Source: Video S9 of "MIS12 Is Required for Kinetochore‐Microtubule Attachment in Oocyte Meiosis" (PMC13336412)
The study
The authors delete Mis12, which encodes a protein of the outer kinetochore network, in mouse oocytes (Mis12-flox with ZP3-Cre) and test what it does during meiotic maturation.

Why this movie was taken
It belongs to a set comparing Mis12-deleted oocytes with and without added mRNA. This oocyte lacks Mis12 and was injected with mRNA for an NDC80-MIS12 fusion, designed to place MIS12 at the outer kinetochore through NDC80. EGFP-MAP4 (green) marks microtubules; H2B-mCherry (magenta) marks chromosomes. Injected oocytes were held in IBMX for at least 3 h, washed, then filmed live by confocal in M2 medium at 37°C. Single panel, 97 frames, 10 min apart; the printed clock runs from 00:00:00 to 16:02:23 (h:min:s). Stacks had 15 planes 3 µm apart; whether frames are projections is not stated. The length of the scale bar in the movie is not given.

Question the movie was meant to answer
How do the spindle and chromosomes behave over time in a Mis12-deleted oocyte supplied with the NDC80-MIS12 fusion?

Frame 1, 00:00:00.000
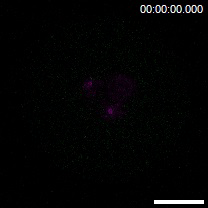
This is a mouse oocyte beginning meiosis I, a division that must pair off homologous chromosomes without centrosomes. Normally, PKA activity holds the oocyte in prophase within its germinal vesicle. When that brake is lifted, here by washing out IBMX, CDK1 activates, the nuclear envelope breaks down, and microtubules nucleate around the chromosomes and sort into a bipolar spindle. Kinetochores capture those microtubules through NDC80, while MIS12 normally links NDC80 to the inner, centromere-bound kinetochore. In mouse oocytes, NDC80 and its partners are also known to help build spindle bipolarity. This oocyte lacks Mis12 but carries an NDC80-MIS12 fusion, so the movie tests whether MIS12 placed at the outer kinetochore supports spindle assembly, chromosome alignment and division.

The oocyte has no spindle yet: EGFP-MAP4 is faint and spread through the cytoplasm, without an aster or microtubule ball. H2B-mCherry lies in a central territory of roughly germinal-vesicle size, as a rounded domain with two denser clumps. The rounded domain is probably chromatin around the nucleolus, and the clumps condensing chromatin elsewhere in the nucleus. That fits late prophase arrest or the very start of resumption, but with no envelope marker and such weak signal, I cannot tell whether the envelope is still intact.

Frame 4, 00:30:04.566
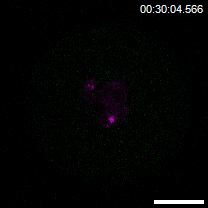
The oocyte is still preparing for spindle assembly, and its chromatin is reorganizing within the central nuclear territory. Over the half hour, the rounded H2B-mCherry domain gradually loses its even, disc-like outline. By 30 minutes it is a patchier mass with a brighter cap on the side away from the lower dense clump, and it runs almost continuously into that clump. The separate clump on the other side persists. If the rounded domain is perinucleolar chromatin, as I guessed, it is probably condensing and loosening from the nucleolus as rising CDK1 activity brings nuclear breakdown closer. Rotation or drift of the nucleus through the imaged depth could also produce much of this change.

EGFP-MAP4 remains dispersed, with no enrichment around the chromatin, so there is no sign yet of chromatin-driven microtubule assembly. That fits wild-type mouse oocytes, in which the envelope typically breaks down about one to two hours after release from IBMX. Neither the Mis12 loss nor the fusion can be judged before kinetochores meet microtubules.

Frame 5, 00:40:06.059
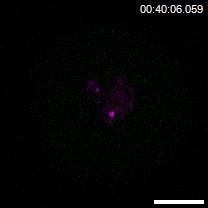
The oocyte still shows no sign of spindle assembly, and its chromatin looks rearranged within the nuclear territory rather than further condensed. The broad H2B-mCherry domain again has a faint, rounded outline and the bright cap seen at 30 minutes is gone. That weakens my earlier suggestion that chromatin was loosening from the nucleolus; nuclear rotation or movement through the imaged depth now explains that change better.

The lower clump remains the brightest chromatin, as a compact focus, while the clump across the nucleus now shows one small focus at its inner edge instead of two. These foci are probably chromocentres, the clustered pericentromeric heterochromatin of mouse chromosomes, though early condensing bivalents could look similar. Individual chromosomes are not resolved.

EGFP-MAP4 remains dispersed, with no enrichment around the chromatin. The oocyte is therefore probably still before, or just at, envelope breakdown, and the fusion has not yet been tested.

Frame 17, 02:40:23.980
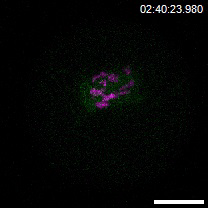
The oocyte has entered meiosis I and begun building a spindle around its condensed chromosomes. Rising CDK1 activity probably drove condensation: the diffuse chromatin became three separate masses by 1:00, then sharper, brighter clumps by 1:10, when faint EGFP-MAP4 first appeared in the space between two of them. Envelope breakdown therefore probably fell around 1:00-1:10, with the nuclear contents opened to tubulin and assembly factors.

The chromosomes then gathered into one cluster by 2:00 as microtubules accumulated around them, consistent with chromatin- and MTOC-driven nucleation. From 2:20, the cluster opened into elongated bodies, probably bivalents, many lying roughly along the line between two flanking MAP4-rich regions. By 2:40 they are more spread out, with no metaphase plate. This suggests an emerging axis along which microtubules are stretching bivalents, but focused poles and kinetochore fibres are not resolved. Early assembly proceeds without Mis12; whether the fusion helps needs the comparison oocytes and later alignment.

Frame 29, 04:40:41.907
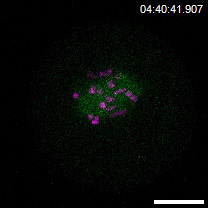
The oocyte is in prolonged prometaphase: its spindle is gaining microtubules, but its chromosomes have not aligned. The clustered chromosomes separate into scattered individual bodies by 3:20. EGFP-MAP4 then strengthens among them from about 3:40, filling a broad, roughly oval microtubule mass by 4:20-4:40. The reporter is still accumulating in the cytoplasm, so only part of this brightening is microtubule gain. The mass's ends remain wide, so I cannot call it a mature bipolar spindle.

Several thin, elongated bodies, probably stretched bivalents, lie roughly along the mass's long axis. This supports the emerging axis I inferred earlier and suggests opposing pulls on homologous kinetochores, though attachments are not resolved. Others are compact and sit at the edge, including a group near one end since about 3:20 and one chromosome isolated beyond the microtubules at 4:40.

Wild-type oocytes also push chromosomes outward into a prometaphase belt before congression, but this scatter extends toward the ends, suggesting weak or unstable attachments. The fusion has not yet produced alignment; delay and failure remain indistinguishable.

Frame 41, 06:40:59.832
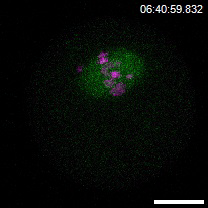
The Mis12-deleted oocyte is now congressing most of its chromosomes to the spindle equator, which favours delay over outright failure for the scatter I noted earlier. Through 6:20 compact chromosomes still sit near both ends, although from about 6:00 several elongated bodies, probably bivalents under opposing pulls, already lie parallel to the long axis in the middle. Most of the end chromosomes then move in between 6:20 and 6:30, and by 6:40 an irregular band lies across the spindle, flanked by two brighter EGFP-MAP4 halves. This makes bipolarity clearer, although the ends remain broad.

Such abrupt congression probably reflects more kinetochores gaining stable end-on attachments to opposite poles, as the fusion should allow, but the comparison oocytes are needed to credit it. Alignment is incomplete: one chromosome lies beyond the microtubules on one side and another sits off the band in the opposite half, so checkpoint signalling may persist.

The spindle also shifts toward the nearer cortex, mainly after 5:40. This is consistent with the actin-dependent migration known in mouse oocytes.

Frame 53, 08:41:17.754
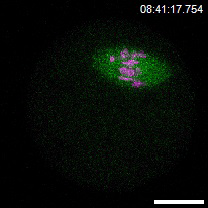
The Mis12-deleted oocyte has now built a metaphase-like plate in a clearly bipolar spindle. The chromosome off the band in the leading half joins it by about 6:50; another body then shows off the band in the trailing half at 7:00-7:11, and by 7:40 nearly all the chromosomes form a compact band across the equator. One chromosome lingers near or beyond the microtubule edge of the trailing half until about 8:00. It, or a body like it, lies inside the spindle from 8:11 and touches the plate at 8:20, but by 8:41 it again stands about a quarter of the spindle's length away, suggesting a capture that did not hold.

The spindle lengthens and narrows, consistent with a better-organised microtubule array. Its EGFP-MAP4 also brightens, but about half of that rise matches reporter accumulating in the cytoplasm. From about 8:00 the spindle also moves lengthwise, one pole leading toward the cortex, a clearer sign of migration than the earlier shift.

By 8:41 the plate is looser, with several bodies drawn out along the axis, probably bivalents under tension from both poles. No two chromosome sets have separated, so this is not anaphase; the off-plate chromosome may still sustain checkpoint signalling. The alignment fits functional kinetochores supplied by the fusion: in a companion movie of a Mis12-deleted oocyte without it, no plate formed before anaphase.

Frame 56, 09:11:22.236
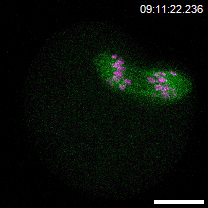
The Mis12-deleted oocyte has entered anaphase I. The plate is still largely intact at 9:01, though one body at its margin, probably a bivalent, is drawn out along the spindle surface toward the leading pole. By 9:11 two chromosome groups lie well apart in a longer, bent spindle. The APC/C has probably driven separase activation, releasing arm cohesion so homologues can separate. EGFP-MAP4 is weaker between the groups, as expected of a developing midzone. The cell margin dips inward beside that midzone while the leading half fills a bulge, so furrowing and polar body extrusion have probably begun. Anaphase falls roughly eight hours after the inferred envelope breakdown, within the usual wild-type range.

The off-plate chromosome still lay apart at 9:01, at the spindle edge nearer the trailing pole, so it apparently never aligned. Division soon afterwards fits the mouse oocyte checkpoint's weak response to a few misaligned chromosomes (PMC3898714). Both groups are uneven, with two bodies trailing toward the midzone in the inner one. The fusion therefore is compatible with bulk segregation, but accurate segregation cannot be judged.

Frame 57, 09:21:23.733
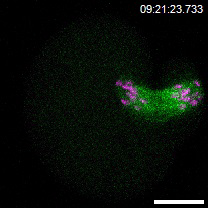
The Mis12-deleted oocyte is moving through late anaphase I, drawing both chromosome sets to the spindle ends while building a central spindle. The sets lie somewhat farther apart, and little EGFP-MAP4 remains poleward of them, although the whole spindle is no longer than before. This suggests that kinetochore fibres shortened as microtubules lost their polar regions. EGFP-MAP4 is now strongest between the sets, confirming the midzone I inferred; falling CDK1 activity probably lets PRC1 and kinesins bundle these antiparallel microtubules.

The cortex cuts in deeply on one side and the spindle arches around it, with the outer set inside a growing bulge. This supports furrowing and polar body extrusion, probably driven by RhoA-activated actomyosin, but the midzone still spans both sides, so abscission has not occurred.

Two bodies still lag behind the inner set, and the outer set remains scattered. No chromatin visibly bridges the central midzone, but equal segregation cannot be confirmed.

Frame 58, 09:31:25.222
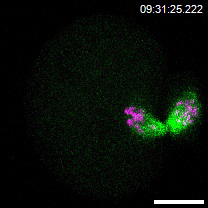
The Mis12-deleted oocyte is in telophase I, its cytokinetic ring closing around the central spindle to separate the first polar body. The broad, arched midzone of ten minutes ago has been pinched to a narrow waist, now indented on both sides. EGFP-MAP4 is dense on either side of the waist but dim within it, as expected of a forming midbody, where tightly packed overlap proteins often exclude other microtubule binders. Actomyosin contraction probably compacted these bundles. The two sets are no farther apart, so this interval is mainly cytokinesis. Thin continuity remains possible, and abscission is not shown.

The inner chromosome set is more clustered, and one of its two laggards seems to have rejoined it. The other remains among midzone microtubules, but on the oocyte side of the waist, so it will probably be retained. No chromatin visibly crosses the waist. The polar body's chromosomes remain dispersed among microtubules. The fusion is thus compatible with near-complete cytokinesis, though not proof of correct chromosome number.

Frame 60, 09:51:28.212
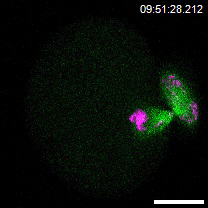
The Mis12-deleted oocyte is completing telophase I and packing its retained chromosomes together. The inner set tightens from an open, irregular group into one dense H2B-mCherry clump, with a short tail folding in by 9:51. In wild-type oocytes, chromosomes stay condensed between the meiotic divisions without rebuilding a nucleus. A cone of microtubules still runs from the clump to the waist, but EGFP-MAP4 fades, most clearly in the dense patch just inside the polar body, so the central spindle is probably disassembling.

The lagging body has not rejoined the set and is being stretched. By 9:41 it is drawn out into a thin H2B-mCherry line within the cone, and by 9:51 a beaded line reaches close to the waist. Part of it is therefore probably still held from the polar body side, and chromatin may sit near the abscission site, making my prediction of retention less secure. Thin continuity persists, so abscission remains unproven.

The polar body lengthens along the oocyte surface, its chromosomes spreading toward opposite ends of its microtubule mass. Microtubule pushing or cell flattening could cause this; it is not evidence of a second division.

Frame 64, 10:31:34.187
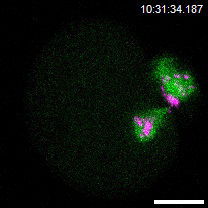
The Mis12-deleted oocyte is passing from telophase I toward meiosis II, probably as CDK1 activity rises again and restarts microtubule assembly around the retained chromosomes. The chromosome clump stays dense until about 10:11, begins to spread by 10:21, and by 10:31 has opened into irregular bodies enclosed by EGFP-MAP4, which earlier lay mainly on the waist side. The old central-spindle cone meanwhile dwindles to a thin tail. This looks like the start of a meiosis II spindle, but no bipolar axis is clear yet.

The lagging body is now stretched so thin that at 10:01 only a faint H2B-mCherry line runs from the cone through the waist to the polar body's chromatin. Its signal then concentrates at the waist at 10:11, forms a short patchy line into the polar body at 10:21, and remains as a small spot at the cone's tip at 10:31. The laggard is therefore probably caught across or near the abscission site, though it cannot be followed with certainty, and abscission remains unproven.

The polar body's chromosomes redistribute from its two ends, with a dense mass gathering beside the waist at 10:31 as its microtubule mass shortens and broadens.

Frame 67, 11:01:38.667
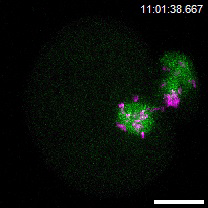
The Mis12-deleted oocyte is entering prometaphase of meiosis II, building a new microtubule array and spreading its retained chromosomes through it. The chromosome mass opens into separate bodies by 10:41; by 11:01 several sit at the edge of a rounder, fuller EGFP-MAP4 ball, with one just outside it. Growing microtubules and chromokinesins probably push chromosome arms outward before stable attachment, much like the earlier scatter. There is still no clear bipolar axis or plate, so the fusion's effect on meiosis II cannot be judged.

As the central-spindle tail shrinks away, a thin H2B-mCherry thread already links the oocyte's chromosomes to the dense polar body mass by 10:41-10:51 and still runs nearly to it at 11:01. The chromatin caught at the waist is therefore probably part of a bridge, most simply the stretched laggard, although DNA left unresolved at anaphase could look the same. The ball has moved slightly inward, which could be stretching it. Segregation was therefore probably not clean, and abscission remains unproven.

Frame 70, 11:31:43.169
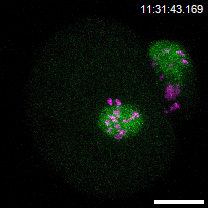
The Mis12-deleted oocyte is stretching, and then probably losing, the chromatin bridge to its polar body as its meiosis II spindle grows. The H2B-mCherry thread persists at 11:11 and by 11:21 runs taut from among the oocyte's chromosomes almost to the dense polar body mass, supporting a true bridge. By 11:31 the span is gone: a short rod remains at the neck, beside a now dimmer mass, while the other end has probably recoiled into the spindle. Rupture, severing at abscission or slippage could explain this, as could rotation out of the imaged depth, since the polar body also shifts. Neither abscission nor DNA damage is shown.

The EGFP-MAP4 array widens into an oval and keeps drifting inward, whereas wild-type meiosis II spindles are normally held near the cortex by actin. Many chromosomes now lie in a loose band across it, suggesting an emerging bipolar axis. Two remain just outside and others lie toward the polar body side, so alignment is incomplete.

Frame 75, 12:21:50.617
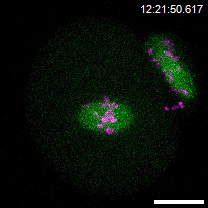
The Mis12-deleted oocyte has built a bipolar meiosis II spindle and gathered most of its chromosomes at the equator, confirming the axis I suspected. EGFP-MAP4 extends from a rounded array into a long oval by 11:51, as the two outside chromosomes and those toward the polar body move into or beside a central band. Kinetochores probably gained more stable attachments to both poles, as the fusion should allow. The band stays loose, and one body sits off it toward the inner pole from about 12:01, so alignment is incomplete and metaphase II arrest cannot be called.

The chromatin bridge does not reform. Its beaded remnant stays at the neck, outside both microtubule arrays, making rupture or severing likelier than rotation, though abscission remains unproven. The spindle still lies deep, perhaps because cortical anchoring is weak.

In the polar body, the dense mass by the neck shrinks and merges into the microtubules by about 12:01. The array then elongates, with chromosomes scattered along it but no plate.

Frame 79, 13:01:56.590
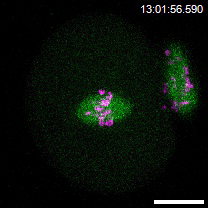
The Mis12-deleted oocyte is holding a bipolar meiosis II spindle with its chromosomes loosely aligned, and no sisters separate. The spindle keeps its length and deep position, while one or two bodies stay off the band toward the inner pole in every frame and others sit at or just outside the spindle's lateral edges. Alignment has probably plateaued, as if the fusion supports bipolar attachment for most chromosomes but not all. This resembles the metaphase II arrest that EMI2 normally maintains by restraining the APC/C, but 40 minutes is too short to establish arrest.

The bridge remnant appears to belong to the polar body side. Its outer part meets polar body chromatin from 12:31 and overlaps the microtubule array by 13:01, while its oocyte-facing tip, now a small spot, stays at the neck. The tip is probably trapped there as the polar body contents shift toward the neck. The polar body array shortens and broadens, with chromosomes still scattered and no plate.

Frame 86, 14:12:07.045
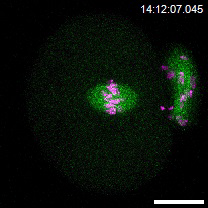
The Mis12-deleted oocyte is keeping a bipolar meiosis II spindle while its chromosomes loosen and then realign. From 13:21 to 13:42 the band broadens to nearly twice its depth along the axis at 13:11, with several bodies standing apart toward the outer pole, but by 14:12 they again form one plate, tighter than at 13:01. Because they return, this was not anaphase. The spindle is no shorter while the band is broad than at 13:11 when it was tight, so an oblique view can explain only part of the spread; transient loss of stable attachments, or chromosomes oscillating about the equator, is more likely. My suggestion that alignment had plateaued looks premature. With sisters still together, metaphase II arrest is better supported, and the fusion seems to permit near-complete alignment. The spindle has drifted slightly back toward the polar body side but remains deep.

In the polar body, the microtubule array lengthens, shortens and lengthens again without forming a plate. When it retreats from the neck at 13:42-13:52, the beaded bridge remnant is left exposed there, supporting a trapped tip; its earlier overlap with the array was probably only positional.

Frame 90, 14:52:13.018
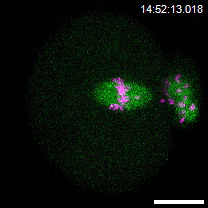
The Mis12-deleted oocyte is still holding a bipolar meiosis II spindle with its sisters together, but one chromosome is again off the plate. The rest stay in a band that looks narrower from 14:42, while the spindle lengthens modestly. A faint body stands just off the band at 14:42, and by 14:52 a similar one, probably the same, lies well toward the outer pole, with no matching movement on the other side. This is therefore not anaphase. It probably reflects an unstable or one-sided attachment, though a lone chromatid is possible. My "near-complete alignment" was thus not stable.

The spindle also moves lengthwise toward the polar body, mostly by 14:42, with its outer pole nearing the stationary bridge remnant. Actin-driven flow may be drawing it cortically, although wild-type mouse metaphase II spindles normally lie parallel to the cortex.

In the polar body, the array narrows into two lobes at 14:32, then shortens into one mass. The chromosomes stay scattered, so this is remodelling, not division.

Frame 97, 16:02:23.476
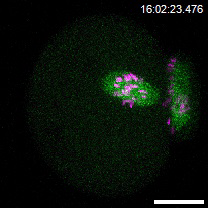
The Mis12-deleted oocyte ends the movie still in meiosis II with a bipolar spindle, but it is losing its aligned plate. The band is tightest at 15:02, when the off-plate body has moved back almost to it. From 15:12 the band loosens; by 15:22 the chromosomes spread nearly twice as far along the axis, and by 16:02 many elongated bodies lie scattered, some well toward either pole. One body leaves the band at 15:12, reaches the inner pole by 15:22, sits outside the microtubules at 15:32-15:42, touches the spindle edge at 15:52 and is no longer distinct at 16:02.

No two sets part and no midzone forms, so this is not anaphase. The spindle keeps nearly its full length, so tilt explains little of the spread; unstable kinetochore attachments, or sisters slipping apart as cohesion weakens, probably do. The steady metaphase II arrest I favoured is therefore less secure.

The polar body's array lengthens along the oocyte, then shortens again, without forming a plate. Overall, the fusion is compatible with bipolar spindles, chromosome alignment, bulk anaphase I and polar body extrusion, but alignment is not durable. In companion movies, Mis12-deleted oocytes without the fusion also extrude a polar body but form no plate, so alignment, not extrusion, is what the fusion may restore.

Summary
A mouse oocyte builds its meiotic spindle without centrosomes, and NDC80 and its partners couple kinetochores to microtubules. This Mis12-deleted oocyte, carrying the NDC80-MIS12 fusion, had no spindle at 0:00. Chromatin condensed and EGFP-MAP4 first gathered beside it at about 1:10, so the nuclear envelope probably broke down around 1:00-1:10. Chromosomes stayed scattered through a long prometaphase, and most congressed abruptly between 6:20 and 6:40, when bipolarity became clear. A metaphase-like plate formed by 7:40, as the spindle moved toward the cortex.

Anaphase I began between 9:01 and 9:11 with a chromosome still off the plate. A furrow pinched the midzone to a narrow waist by 9:31 and formed a polar body, but a laggard stretched toward the waist and was followed by a probable chromatin bridge, lost from view by 11:31. Without visibly rebuilding a nucleus, the oocyte assembled a bipolar meiosis II spindle by 12:21. Its chromosomes aligned, loosened and realigned, then spread along the axis from 15:22 to 16:02 without anaphase II.

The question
The movie answers the descriptive question clearly, for one oocyte. With the fusion, the oocyte builds a bipolar spindle and congresses most chromosomes (6:40-7:40), segregates them in bulk (9:11-9:21), extrudes a polar body (9:31) and forms a second bipolar spindle (12:21). Performance is imperfect: a chromosome is off the plate at 9:01, others lag at 9:11-9:31, and meiosis II alignment is lost by 16:02. Companion movies help judge rescue. Two Mis12-deleted oocytes without added mRNA also made elongated spindles and extruded polar bodies, but their chromosomes stayed scattered, with no plate in either division. An oocyte given Mis12 mRNA aligned most chromosomes in meiosis I and reached a tight meiosis II plate. Chromosome alignment is therefore the likeliest restored step, and polar body extrusion is not evidence of rescue. Single examples cannot settle this; fusion localisation, attachment stability, chromosome number and completed abscission cannot be judged.

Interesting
First, a chromatin thread linked the oocyte to its polar body (10:41-11:21), then left a beaded remnant at the neck. The laggard was drawn into a thin line toward the waist at 9:41-10:01, so it is the simplest source, though unresolved DNA is possible. I am fairly confident of the bridge but less of its cause. Chromatin also seems to span the neck in a companion control, so it may not result from Mis12 loss. Finer imaging with centromere labelling, then γH2AX staining, could test this.

Second, the meiosis II plate repeatedly loosened and re-formed before spreading by 16:02. The spindle kept most of its length meanwhile, so tilt explains little; unstable attachments or weakening cohesion could, with moderate confidence. Cold-stable microtubule assays and chromosome spreads, timed to each state and compared with wild type, would help separate them.

Third, the polar body kept a large microtubule array that changed shape for hours with scattered chromosomes and no plate. Polar bodies in companion movies, with Mis12 mRNA or with Mis12 deleted and nothing added, also keep reshaping arrays without a plate, so this is not peculiar to the fusion. It may retain meiotic kinase activity but lack stable bipolar attachments. The remodelling is clear, the explanation speculative. A CDK1 activity sensor and kinetochore labelling, with wild-type polar bodies alongside, could test it.

